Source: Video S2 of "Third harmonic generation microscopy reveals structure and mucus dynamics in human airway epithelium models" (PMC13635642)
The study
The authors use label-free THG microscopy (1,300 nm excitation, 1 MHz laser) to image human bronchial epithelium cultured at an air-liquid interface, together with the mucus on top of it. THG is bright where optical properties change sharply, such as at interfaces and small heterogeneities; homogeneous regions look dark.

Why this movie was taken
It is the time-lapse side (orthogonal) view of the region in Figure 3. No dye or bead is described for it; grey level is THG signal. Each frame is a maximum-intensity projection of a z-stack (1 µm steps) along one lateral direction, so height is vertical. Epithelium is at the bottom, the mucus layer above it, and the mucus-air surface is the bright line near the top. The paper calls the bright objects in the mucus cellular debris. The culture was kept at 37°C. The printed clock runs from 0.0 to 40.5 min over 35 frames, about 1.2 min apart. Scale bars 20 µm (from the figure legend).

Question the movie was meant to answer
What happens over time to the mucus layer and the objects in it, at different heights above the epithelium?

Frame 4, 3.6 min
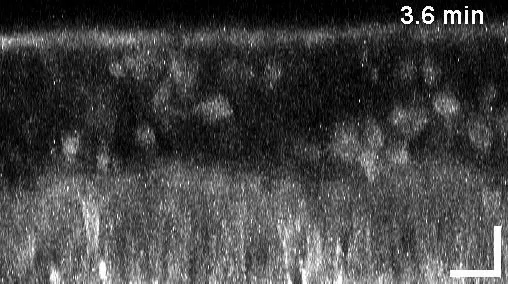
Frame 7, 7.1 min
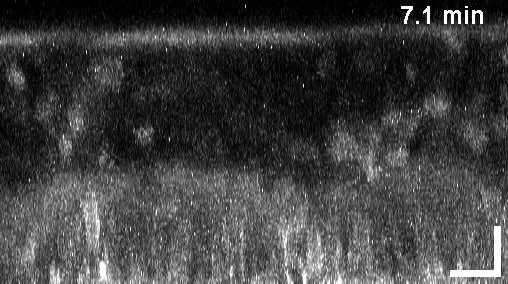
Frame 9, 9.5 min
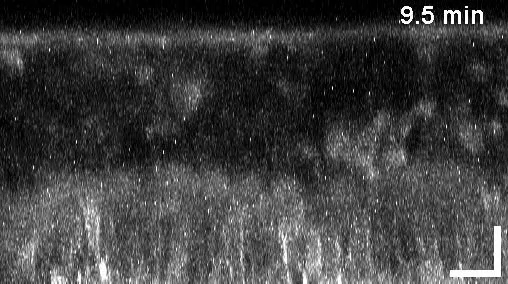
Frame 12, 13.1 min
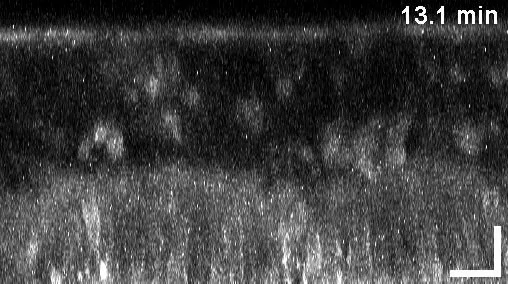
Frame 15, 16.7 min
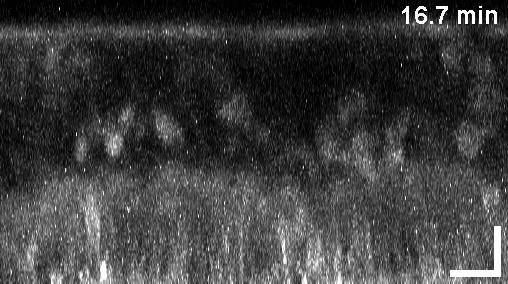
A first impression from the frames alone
The mucus slides over its own slow base although cilia would be expected to drive it from below. Held bases move about 1-2 µm or less while pieces higher in the same group move several micrometres, and chains tip over their bases near 21-27 min. Upper debris is replaced almost every time point. Cilia normally push from below, so the slowest layer lying nearest the cilia is notable. Inference: anchored or weakly driven lower gel, dragged by upper gel transported elsewhere. Flow along the projection axis is hidden.

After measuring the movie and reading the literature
Mucus near airway cells barely moves, top flows
In one field of a cultured human airway, mucus close above the cells stays almost still for up to 40 minutes while mucus higher up flows past it; the authors already report this speed gradient, and why the lowest mucus is slow was not tested.

What was not tested comes first: no cilia were imaged in this patch, and there is no flow map outside it, ciliary arrest or mucin treatment. The cause of the slow base is therefore open. All counts below come from one field of one donor.

The slow base itself is real. In the side view, typical speed is 0.33 µm/min, the measurement floor, at 2-10 µm above the epithelium, and rises to about 1.3 at 22 µm and 2.3 at 30 µm; speed never falls across 8 of 8 height bins. Above that, too few objects can be matched to give a speed, and one bin has no clear direction. Kymographs show 3 of 5 low clump positions held for the whole 40.5 min; one drifted away and one arrived mid-film. Two chains lean over held bases in frames 19-27. The epithelium drifts sideways by at most about one pixel.

Motion along the line of sight could have hidden a fast base. The en-face movie of the same region argues against this: median speeds are 1.1, 4.2, 10.5 and 15.4 µm/min at 55, 65, 75 and 85 µm. The first value is near the floor and becomes 2.6 with a shorter lag. The four heights look like separate recordings, possibly at different times. Lengths of the authors' drawn tracks, which my colour threshold broke up, rank the lowest height shortest but do not order the other three.

The paper already says this. It reports the gradient, names this movie as showing it, and makes it a highlight, explained by a thin lower layer under a cohesive gel. Figure 3 was not available to open; its legend and companion movie were examined.

What remains is interpretation. The sheared zone reaches about 30 µm, several lengths of the 6-7 µm cilia quoted. A simulation places mixing below about 1.8 cilium lengths; a culture model has linear shear driven from its base, whereas here the base is slowest. Piglet tracheal mucus is thought to be held back by goblet-cell mucin. I favour a held or weakly driven lower gel sheared by upper mucus moved from elsewhere, at about even odds. The listed donor beat frequency, 8.6 Hz, makes ciliary arrest unlikely but says nothing about this patch.

There is no independent repeat: two other side views were too noisy, and the other two movies carry no height.

The air surface also rises by about 10 µm, but two measures of the epithelium's vertical position disagree, so thickening is unresolved.

Verdict: real, already reported; the anchoring and remote-drag account is untested.

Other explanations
1. The paper's account (about 0.3): low-viscosity lower layer and cohesive upper gel that transmits ciliary push better. For: same ordering of speeds; computational models are cited. Against: the gradient is several cilium lengths deep and low clumps keep shape for tens of minutes, which suggests gel (inference; viscosity not measured).
2. Low objects are material stuck to, or coming out of, cells rather than the mucus layer (about 0.15). For: several clumps touch the epithelium, and one appears mid-film. Against: S1 panel a shows slow objects over much of the field.
3. Imaging or projection artefact (about 0.05). Against: lateral drift is 0-1 px, and en-face speeds have the same order. Caveat: S1 heights look like separate single-plane recordings, so they may come from different times; only S2 compares heights within one slow stack.
Evaporation, tilt or laser-driven flow could be the upper drive; not tested.

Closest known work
NEAREST: PMC13635642 (the source, opened): same movie, same gradient; only the explanation and the duration of holding differ. 
PMC5845650 (opened, passages): two-layer cilia simulation; chaotic mixing to 1.8 cilium lengths, a no-mixing zone from 1.8 to 3, and constant shearing just above the interface. Same: height-dependent motion near cilia. Differs: shear here extends to about 30 µm. 
PMC4975472 (opened, passages): model of swirling mucus in human bronchial cultures, driven at the base, with velocity linear across the depth. Same: linear shear. Differs: here the base is slowest. 
PMC5596833 (opened, passages): piglet tracheal bundles move slower (0.3 versus about 1 mm/min) than beads; goblet-cell MUC5AC anchoring suggested. Same: mucus held back at the epithelium. Differs: tissue, bundles, no height profile. 
Abstract openings only: PMC10661087, PMC9060506, PMC5799192. 
LEFT AS NEW: only the untested reading that this patch brakes mucus pulled from elsewhere.

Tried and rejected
First S1 speeds were biased to zero by static track overlays; replaced by cleaned images, where panel a still depends on lag. Authors' track extents were broken up by the colour threshold: median 4.7, 9.5, 9.8, 8.0 µm for a-d, so a is shortest but b-d do not rise with height; this goes against the ordering of b-d and is probably a fragmentation effect. Matching S1 to the S2 axis failed (best r = 0.6 among 32 comparisons, each a maximum over 35 frames), so flow hidden along the projection is unknown. S7 and CF S4 side views: correlation is low in much of the mucus, may be noise, and is not monotonic (late CF lag-1 0.51, then 0.23, then 0.72 going down), so they are not counted as repeats. Speeds above about 34 µm in S2: too few matches.

